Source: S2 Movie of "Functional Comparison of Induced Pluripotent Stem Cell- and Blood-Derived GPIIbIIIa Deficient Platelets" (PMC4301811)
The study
The authors make human induced pluripotent stem cells (hiPSCs) from the blood T-lymphocytes of a healthy donor and of a patient with the platelet disorder Glanzmann thrombasthenia, differentiate them into megakaryocytes and platelets, and compare these with platelets taken directly from blood.

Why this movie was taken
It is one of a set recording how platelets behave on a fibrinogen-coated surface after activation. This one shows a platelet derived from healthy control (CTR) hiPSCs, collected from the culture supernatant on days 24 to 30 of differentiation, in the presence of 5 µmol/l ADP and 2.4 µmol/l thromboxane A2. It is a single panel of label-free differential interference contrast microscopy (grey; no fluorescent marker), taken with a 40× objective. The first image was taken after 1 min and the following ones every minute; there are 6 frames and no printed clock. Scale bar 10 µm. Other objects in the field are not identified by the paper.

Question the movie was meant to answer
How do the shape and edge of an activated control hiPSC-derived platelet on fibrinogen behave over several minutes?

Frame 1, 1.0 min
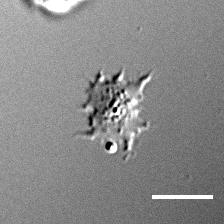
This platelet, shed by a megakaryocyte grown from healthy-donor hiPSCs, is already activated and adherent at the first time point, caught between putting out filopodia and filling in lamellae. In blood platelets, ADP acts through P2Y1 and P2Y12 and thromboxane A2 through the TP receptor. Calcium, Rho-family and integrin-activating signals then switch GPIIbIIIa to its high-affinity state, although receptors hindered in this switch can still hold surface-bound fibrinogen (PMC3857192). Bound to fibrinogen, the integrin signals back into the cell and anchors new actin: bundled filaments push out filopodia, and branched networks spread sheets between them. Glanzmann platelets lack functional GPIIbIIIa, so this control shows what an intact receptor might support; the movie asks whether the edge keeps remodelling over minutes.

Here tapered spikes, the longest nearly 4 µm, radiate around most of the margin, while thin, smooth sheets web the bases of some of them. The body has flattened to roughly 8–10 µm, well beyond the 2–3 µm typical of a resting blood platelet, although culture-derived platelets can start larger. Its thick, granular centre is probably a granulomere, with organelles and granules gathered by the contracting cytoskeleton. The refractile sphere at its margin could be a membrane bleb, vesicle or attached particle; the larger neighbouring object is unidentified.

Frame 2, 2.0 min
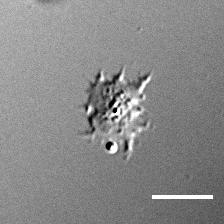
The platelet keeps remodelling its edge locally while its overall footprint hardly changes, so filopodia and lamellae seem to be turning over on a stable adhesion. Along the top margin the middle filopodium thins and lengthens by about half a micrometre. The longest one straightens without its tip moving, and the thin sheet at its base becomes more uneven, possibly ruffling. The clearest loss is at the lower left, where the spike's faint tip draws back by about 0.7 µm; the left-flank spike is also blunter, with a thick ridge behind it, and the forked lower tip has become a single point. On the right flank the body margin bulges outward by about half a micrometre above the short right-hand spike, with a barely visible rim beside it that could be an early lamella or bleb.

Fixed tips fit anchorage to fibrinogen, probably through GPIIbIIIa. A spike probably lengthens where actin assembly outpaces retrograde flow and shortens where myosin pull or filament disassembly wins, but the movie cannot separate these. The granular centre holds its place, with only small rearrangements and no clear further gathering. The sphere also stays put, so it is probably attached, whereas the unidentified neighbour has largely left the field.

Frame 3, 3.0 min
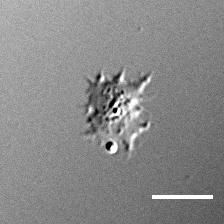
The platelet may now be adding lamella on its right flank, while its filopodia keep turning over and its overall footprint stays much the same. The very thin, rounded rim there, barely visible a minute ago, now bridges the notch above the short right-hand spike, and below it the edge has become a smoother, continuous ridge running to the bottom spike. Branched, probably Arp2/3-driven actin could be pushing membrane out between two anchored points, although so faint a curved rim could also be a shallow bleb. A second, even fainter protrusion reaches roughly 2 µm outward from the flank just below the longest filopodium.

On the upper left shoulder a short filopodium of about 1 µm has appeared, while the faint tip of the lower-left spike draws back a few tenths of a micrometre further. The thick ridge on the left flank has softened, perhaps as that edge flattens. Protrusion and retraction therefore coexist in one cell, which suggests local control under a shared agonist stimulus.

The three upper tips barely move, though the longest filopodium is now slightly kinked, and the granular centre holds its place, consistent with sustained adhesion.

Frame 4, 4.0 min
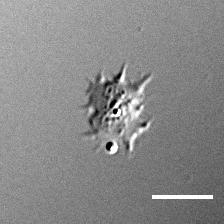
The platelet now favours filopodia over lamella, and the thin margin it extended on the right flank has not lasted. The faint rounded rim no longer joins the body, the notch is open again, and a short, thick ridge stands at the edge of the body behind it. The short right-hand spike has meanwhile gained about 0.6 µm of fine tip just where the rim met it, so part of the rim may have collapsed onto the spike while the rest drew back through actin disassembly and myosin pull. So brief an excursion fits either a poorly anchored lamella or a bleb. The fainter protrusion below the longest filopodium is still just traceable.

Meanwhile the middle upper filopodium lengthens by nearly 1 µm and a thin filopodium sharpens on the left flank, while the lower-left spike keeps its length. A very faint filopodium is emerging beside the sphere. Bundled actin is probably still assembling at the growing tips. The longest filopodium has straightened again with its tip nearly fixed, suggesting tension against an anchored end. The granular centre stays put, so remodelling remains largely confined to the edge.

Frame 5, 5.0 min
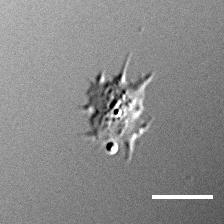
The platelet's strongest growth yet is in one filopodium: the middle upper one gains about 2 µm in a minute, reaching roughly 5 µm and overtaking its neighbour as the longest. Its thick base stays put while the new distal part is thin and straight, as expected if a narrow actin bundle is elongating at its tip. This rate needs only about a dozen subunits per second on each filament, although a raised tip settling into focus could add to the apparent gain. The bottom spike also extends by roughly 0.7 µm, the short right-hand one tapers to a finer point, and the left-flank filopodium starts to thicken behind its fine tip.

The right flank meanwhile smooths between the longer upper filopodium and the body, where the thick ridge has flattened into a continuous margin, probably as lamella refills; the fainter protrusion from this flank is gone. The notch below stays largely open. The filopodium beside the sphere is fading but can still be traced. The granular centre remains fixed, so five minutes of agonist exposure still leaves an active edge around a stable body.

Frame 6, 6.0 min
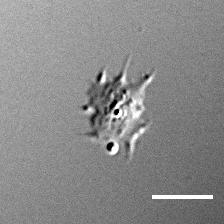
The platelet's fast filopodial growth has stopped: after gaining about 2 µm in the previous minute, the middle upper filopodium holds or loses a few tenths of a micrometre, and its distal part is fainter. Actin assembly at its tip has probably fallen back into balance with retrograde flow, though a tip tilting out of focus would look similar.

Material now gathers within other protrusions. The upper-left filopodium becomes stouter and about 0.6 µm longer, and the thickening on the left-flank one rounds up into a dense knob that sits slightly further out, without a clear loss of reach. A swelling that was only hinted at before becomes distinct near the end of the upper-right filopodium, whose tip also gains a few tenths of a micrometre. Cytoplasm or actin moving into the tips could form such knobs, as could membrane bunching on a shortening core; a slight focus shift may exaggerate them. Meanwhile the lower-left spike gains a little fine tip, the short right-hand one loses about half a micrometre, and the faint filopodium beside the sphere is gone. The beaded lower-right margin smooths into a straighter ridge, perhaps under tension between its two spikes.

The granular centre stays anchored. Over six minutes, this control platelet keeps reshaping its edge without spreading into a full lamellar disc.

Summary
In blood platelets, ADP and thromboxane A2 activate GPIIbIIIa, which links fibrinogen to actin. Bundled actin then builds filopodia and branched actin builds lamellae. This healthy-donor hiPSC-derived platelet was already flattened, spiky and adherent at 1 min, so its attachment and first shape change were not recorded.

From 1 to 6 min its body held its place and footprint while its edge remodelled locally. By 2 min the lower-left spike had shortened by about 0.7 µm and the left-flank one had blunted, while the middle upper filopodium lengthened and the right flank bulged slightly. A thin margin there, either lamella or bleb, bridged a notch at 3 min, and by 4 min it no longer did. Between 4 and 5 min the middle upper filopodium gained about 2 µm, then stalled by 6 min. Meanwhile the right flank smoothed, and the left-flank spike thickened into a dense knob. Protrusion and retraction thus coexisted, probably reflecting local balances of actin assembly, retrograde flow and adhesion. The platelet never became a full lamellar disc; in blood platelets too, only a fraction go on from filopodia to full lamellar spreading on fibrinogen (PMC7281675).

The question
The activated control platelet keeps a stable, flattened body and a continuously changing edge. Its filopodia lengthen, shorten and thicken individually, and thin sheets fill or vacate the gaps between them. The 1 and 2 min frames show early turnover, 2 to 4 min the brief margin, 4 and 5 min the fastest filopodial growth, and 5 and 6 min its stall.

The movie answers clearly for overall shape in this one platelet, but only partly for edge dynamics. One-minute sampling misses fast ruffles and blebs, and focus affects faint tips. It cannot show that GPIIbIIIa causes this behaviour: in the same study's companion movie, a patient hiPSC-derived platelet also keeps changing its edge, with rounded, ruffled margins rather than long spikes, and another control hiPSC-derived platelet is broadly spread with few spikes. Edge movement alone therefore does not report the receptor.

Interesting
First, one filopodium surged while its upper neighbours hardly grew (4 to 5 min). Actin assembly may be controlled tip by tip rather than by agonist level. I am fairly confident of the growth but not of the cause. Faster imaging with an actin label, plus formin or Arp2/3 inhibitors, would test this.

Second, a compact round body sits within the granular centre in all six frames, holding its place beside an elongated one while smaller neighbours rearrange. Its shading matches that of the protrusions, favouring dense material over a fluid vacuole. It could be a granule cluster or a single large granule, so confidence in its identity is low. Granule markers with z-stacks, and a secretion reporter, would distinguish these.

Third, the marginal sphere stays attached throughout without clear growth or retraction, which argues against a rapidly cycling bleb. It could be a stable procoagulant balloon, a vesicle or a particle. I am confident only of its persistence. Annexin V and membrane dye would separate these, with calcium imaging to follow a balloon's origin.

